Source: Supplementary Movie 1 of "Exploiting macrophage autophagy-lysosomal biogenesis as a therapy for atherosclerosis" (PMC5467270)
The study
The authors ask how the autophagy-lysosome system of macrophages behaves in atherosclerosis, and test what extra TFEB, a transcription factor that controls autophagy and lysosomal genes, does in mouse macrophages and plaques. They also test the sugar trehalose.

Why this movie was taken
It is the control for a live-imaging comparison with TFEB-overexpressing macrophages. The cells are thioglycollate-elicited peritoneal macrophages from mice expressing GFP-LC3, without the TFEB transgene, kept in DMEM with no drug. Green is GFP-LC3; LC3 is an autophagosome coat protein, and the authors measured the GFP-LC3-positive area above a threshold, relative to the first image. Single panel, confocal, 37 °C and 5% CO2. One image every 30 s for 20 min (40 frames in the file). No clock or scale bar is visible in the frames supplied, and the scale is not stated.

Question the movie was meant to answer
In control macrophages in plain medium, does the GFP-LC3 signal and its pattern change over 20 min, and if so how?

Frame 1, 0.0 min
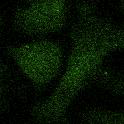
These peritoneal macrophages, recruited by thioglycollate and now spread on a dish, are professional degraders: they engulf material and digest it in lysosomes, and they use autophagy to feed their own worn-out proteins and organelles into the same lysosomes. LC3 reports on that second route. Most of it is normally soluble (LC3-I); when an autophagosome forms, LC3 is joined to the lipid phosphatidylethanolamine (LC3-II) and gathers on the membrane as a punctum. After fusion with a lysosome, acid quenches GFP and proteases degrade the LC3 left inside, so puncta reflect the balance between formation and clearance. TFEB raises the supply of autophagy and lysosomal proteins; these cells have only their own TFEB, and plain DMEM without a drug neither blocks degradation nor deliberately induces autophagy, so the movie probes baseline turnover.

At the start, GFP-LC3 is mostly diffuse through the cytoplasm of a compact cell, its elongated neighbour and several fainter cells. Only a few brighter spots, such as one at the compact cell's margin, could be autophagosomes; the fine speckle is largely detector noise and cannot be counted as puncta. The cells therefore appear to hold few large autophagosomes, consistent with low basal autophagy, although rapid clearance would look similar in a single image.

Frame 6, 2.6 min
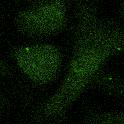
The macrophages are holding a few LC3-rich structures rather than filling with new ones. The spot at the compact cell's margin persists and is clearer by 2.6 min, as is one near the far end of the elongated cell; their persistence separates them from noise. A third, in the dim cell region beside it, fades, then sharpens in a slightly shifted position. More LC3 could be joining these membranes, but vesicles drifting into the thin confocal plane would look the same. If they are autophagosomes, they have not yet been quenched by lysosomal acid; LC3 aggregates or autofluorescent ingested material remain possible.

Most GFP-LC3 stays diffuse, so there is no sign of a broad shift onto membranes. Meanwhile the compact cell draws in its pointed side and lower tip and becomes rounder, probably by actin-driven remodelling of its edge, independent of autophagy.

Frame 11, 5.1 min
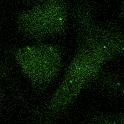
Small LC3-rich structures are now coming and going one by one against a cytoplasm that stays mostly diffuse. In the upper cell, a punctum emerges near the margin at about 4.1 min and is brighter by 5.1 min. The elongated cell shows two more from about 4.6 min, one midway along its lower half and one toward its far end. Progressive brightening fits LC3-II loading onto a growing autophagosome, which in other cells takes several minutes, but a vesicle moving into focus could do the same.

The older structures behave differently. The far-end punctum and the one in the dim cell shift outward, probably through vesicle transport or cell movement, and the latter has faded by 5.1 min. The compact cell's spot dims, then partly recovers. That recovery favours focus changes over lysosomal quenching there, so fading alone cannot prove clearance.

The compact cell's lower end tapers again, so its earlier rounding was a reversible edge fluctuation.

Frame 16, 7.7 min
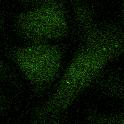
The macrophages still carry only a handful of LC3-rich structures, and these behave as moving vesicles in cells that are not accumulating them. The elongated cell's older far-end punctum, in view since the first minute, reaches the edge of the imaged field and is gone after 5.6 min, so its loss need not be clearance. The upper cell's punctum dims by 5.6 min, recovers by 6.7 min while sliding along the margin toward the compact cell, and is almost lost at 7.7 min. The compact cell's spot disappears at 6.7 min and returns at 7.2 min; the elongated cell's lower punctum blurs at 7.2 min and is sharp again at 7.7 min. Recovery within one frame near the same place is too fast for breakdown and rebuilding, so these vesicles are probably bobbing through the focal plane. This weakens brightening as evidence of LC3 loading.

A second spot on the compact cell's margin, visible from 5.1 to 6.7 min, slides toward the side facing the elongated cell and is lost by 7.2 min; lysosomal quenching or movement out of focus could explain that. The GFP-LC3 pool stays mostly diffuse, consistent with low autophagosome content, although turnover rate remains unresolved.

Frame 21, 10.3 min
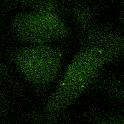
The macrophages are exchanging LC3-rich structures roughly one for one, so the pool stays small and most GFP-LC3 remains diffuse. The elongated cell now keeps three puncta in view through most of the interval: one toward its far end, which is the one first seen at about 4.6 min, and two on opposite sides of its lower half. The far-end punctum creeps toward the cell body, and the lower inner one edges toward the compact cell, dimming at 8.2 and 9.2 min. The third holds still until about 9 min and then edges toward the cell's outer side. These shifts are similarly small but differ in direction, so drift of the whole cell cannot explain them all; slow vesicle transport, cytoplasmic flow or local deformation of the cell is more likely.

The compact cell's original spot weakens by 9.2 min and is missing at 9.7 and 10.3 min, while a faint one appears at its margin facing the elongated cell from 9.2 min. This could be a new structure or the spot that slid in that direction earlier. The upper cell's punctum returns, peaks at 8.7 min and is gone by 9.7 min. Fusion with lysosomes could account for the losses, and autophagosome formation for the gain, but movement through the focal plane fits both.

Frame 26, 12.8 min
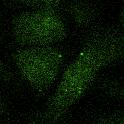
The macrophages keep swapping a few LC3-rich structures while most GFP-LC3 stays diffuse, so they show no net build-up. The compact cell's margin punctum, present since 9.2 min, barely moves and roughly doubles in brightness to a peak at 12.3 min. Staying in place while brightening over about 3 min fits LC3-II loading onto a forming autophagosome, making it the best candidate so far, though a vesicle settling into focus would look the same. If it is an autophagosome, its GFP has not yet been quenched.

The elongated cell loses sight of its far-end punctum at 11.3 min, just as another appears on its margin facing the compact cell. This one is still there, brighter, at 12.8 min, after dimming in between, which is not the steady brightening expected of a growing autophagosome. It could be a new autophagosome, a vesicle entering focus or even the far-end vesicle carried along microtubules, since vesicle transport in other cells can cover 2–6 µm within 5–10 s (PMC8732932).

The outer punctum in that cell's lower half drifts toward the near end, peaks at 11.8 min and is weaker afterwards. The inner one is lost at 10.8 min; a spot farther along at 12.8 min may be its return. Lysosomal quenching remains possible for either change.

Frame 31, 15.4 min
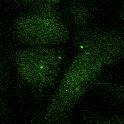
The compact macrophage gains an LC3-rich structure well inside its cytoplasm, a second candidate for a forming autophagosome after its margin punctum. It is faint at 13.3 min, clear by 13.8 min and bright from 14.9 to 15.4 min, while hardly moving. LC3-II accumulating on a growing membrane would explain this rise over about 2 min, although a vesicle rising slowly into focus remains possible.

The older structures persist. The compact cell's margin punctum, though dimmer than at its peak, has now stayed visible for about 6 min, so if it is an autophagosome, its GFP has not been fully quenched. The elongated cell's margin punctum shifts outward together with the edge it sits on, so it probably rides with the advancing margin rather than running on a motor. That cell's outer lower-half punctum brightens again at 14.4 min, so its earlier fading was probably not clearance.

One extra punctum is not a broad response: most GFP-LC3 remains diffuse.

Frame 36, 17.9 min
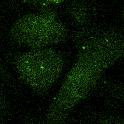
The macrophages keep trading LC3-rich structures, and the compact cell loses the margin punctum it had held since 9.2 min. That punctum dims modestly after 15.4 min, slides along the edge between 15.9 and 16.9 min, is bright again at 16.9 min and is gone one frame later. Acid quenching after fusion with a lysosome could do this, but there is no progressive fade, and a vesicle that starts to move just before it vanishes may simply have left the focal plane.

The same cell's interior punctum stays bright and almost stationary, without a sustained rise. If it is an autophagosome, its LC3 coat has probably reached a plateau and its GFP is not yet quenched. A second, fainter spot appears on that cell's opposite side by 16.9 min.

The elongated cell's outer lower-half punctum dims almost to nothing after 16.9 min, while another persists on its near-end margin from about 16.4 min. Its older margin punctum stays bright, with a faint companion beside it in several frames. A bright cell part with puncta appears at the field's upper border, probably by moving into view, and could raise the measured LC3 area without new autophagy. Elsewhere, GFP-LC3 remains mostly diffuse.

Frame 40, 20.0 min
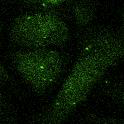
The control macrophages end with more discrete LC3-rich structures than they began with: about seven are in view at a time in the last 2 min, against about three in the first 2 min, leaving out the cell part that entered at the border. The diffuse pool has not brightened alongside, so a general gain in signal does not explain the rise. The numbers are still small, and vesicles entering focus could contribute.

The compact cell's interior punctum stays bright and nearly still, so it has gone about 6 min without full quenching if it is an autophagosome. That cell's opposite spot stays faint until 19.5 min and is missing at 20.0 min, as two fainter ones show near its lower margin. The upper cell gains a punctum at its outer margin from 18.5 min. The elongated cell's outer lower-half punctum probably returns, arguing against its clearance. Its older margin punctum and the companion come close together from 18.5 to 19.5 min but remain two separate spots, so fusion is not shown.

Most GFP-LC3 is still diffuse. Low autophagosome content with local exchange and a modest late gain fits autophagy near its basal level, but content is not flux: measuring that needs lysosomal degradation blocked or an acid-stable second tag.

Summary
Macrophages wrap worn-out contents in LC3-coated autophagosomes and deliver them to lysosomes, where acid quenches GFP. A GFP-LC3 punctum therefore reports the balance between formation and clearance. At 0.0 min these control cells held most GFP-LC3 diffusely, with only a few bright spots. From about 4 to 13 min, individual puncta appeared, dimmed, shifted and often returned, probably moving through the focal plane as well as along the cell; one left by crossing the edge of the field. One margin punctum in the compact cell appeared at 9.2 min and brightened in place until 12.3 min, as a forming autophagosome might. It slid along the edge and vanished between 16.9 and 17.4 min without a progressive fade, so quenching and loss of focus are both possible. That cell also gained an interior punctum between 13.3 and 14.9 min, which stayed bright and nearly still to 20.0 min. Puncta in view rose from about three early to about seven in the last 2 min, yet the diffuse pool still dominated. This fits a low standing number of autophagosomes with local exchange and a modest late rise. The cells meanwhile reshaped their edges.

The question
The GFP-LC3 pattern changes modestly: a mostly diffuse signal stays mostly diffuse, while small puncta come and go and become more numerous after about 13 min. The frames at 0.0 and 20.0 min show this best; 5.1 and 10.3 min show the exchange, and 15.4 min the brighter late puncta. The movie largely answers the question for this field. It rules out a broad shift of LC3 onto puncta large enough to resolve here. The punctate area does rise, roughly threefold by local contrast and even without the bright cell part that enters late, but its size depends on the threshold and rests on a handful of puncta. It does not measure flux. In the authors' companion movie of control macrophages in bafilomycin, which blocks lysosomal degradation, puncta rise about sixfold in 20 min. Few puncta here therefore probably reflect clearance keeping pace with formation rather than an idle pathway, although the fields and cells differ. This movie alone cannot show how TFEB cells differ.

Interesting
First, the compact cell's interior punctum hardly moves for about 6 min, and its margin punctum held nearly as still for a similar time before sliding away. Either could be an autophagosome held at its assembly site, an LC3-coated phagosome or an aggregate. I am confident of their persistence, not their identity. Co-imaging WIPI2, p62 and LysoTracker, with ATG14 or Rubicon loss, would help separate these.

Second, many puncta sit near cell margins. In HEK293T cells, neutral LC3 autophagosomes, the kind GFP shows, lay more often in the cell centre and acidified ones at the periphery (PMC8732932). Bright GFP at the margin is therefore unexpected for canonical autophagosomes. It might reflect peripheral formation or LC3 on internalised membranes, but the optical section and dim edges could bias what is seen. Confidence is low; three-dimensional imaging with membrane and dextran labels would test it.

Third, puncta become more frequent late. Repeated illumination or nutrient stress, if the DMEM lacked serum, could slowly induce autophagy, but so could chance or focus. The authors' second movie of GFP-LC3 macrophages in DMEM shows no sustained rise, while the TFEB movie in DMEM does rise late, so the trend varies between fields. Confidence is moderate to high for the rise in this field and low for its cause. Comparing light doses and serum conditions across many cells, with bafilomycin and an acid-stable tandem reporter, would test it.

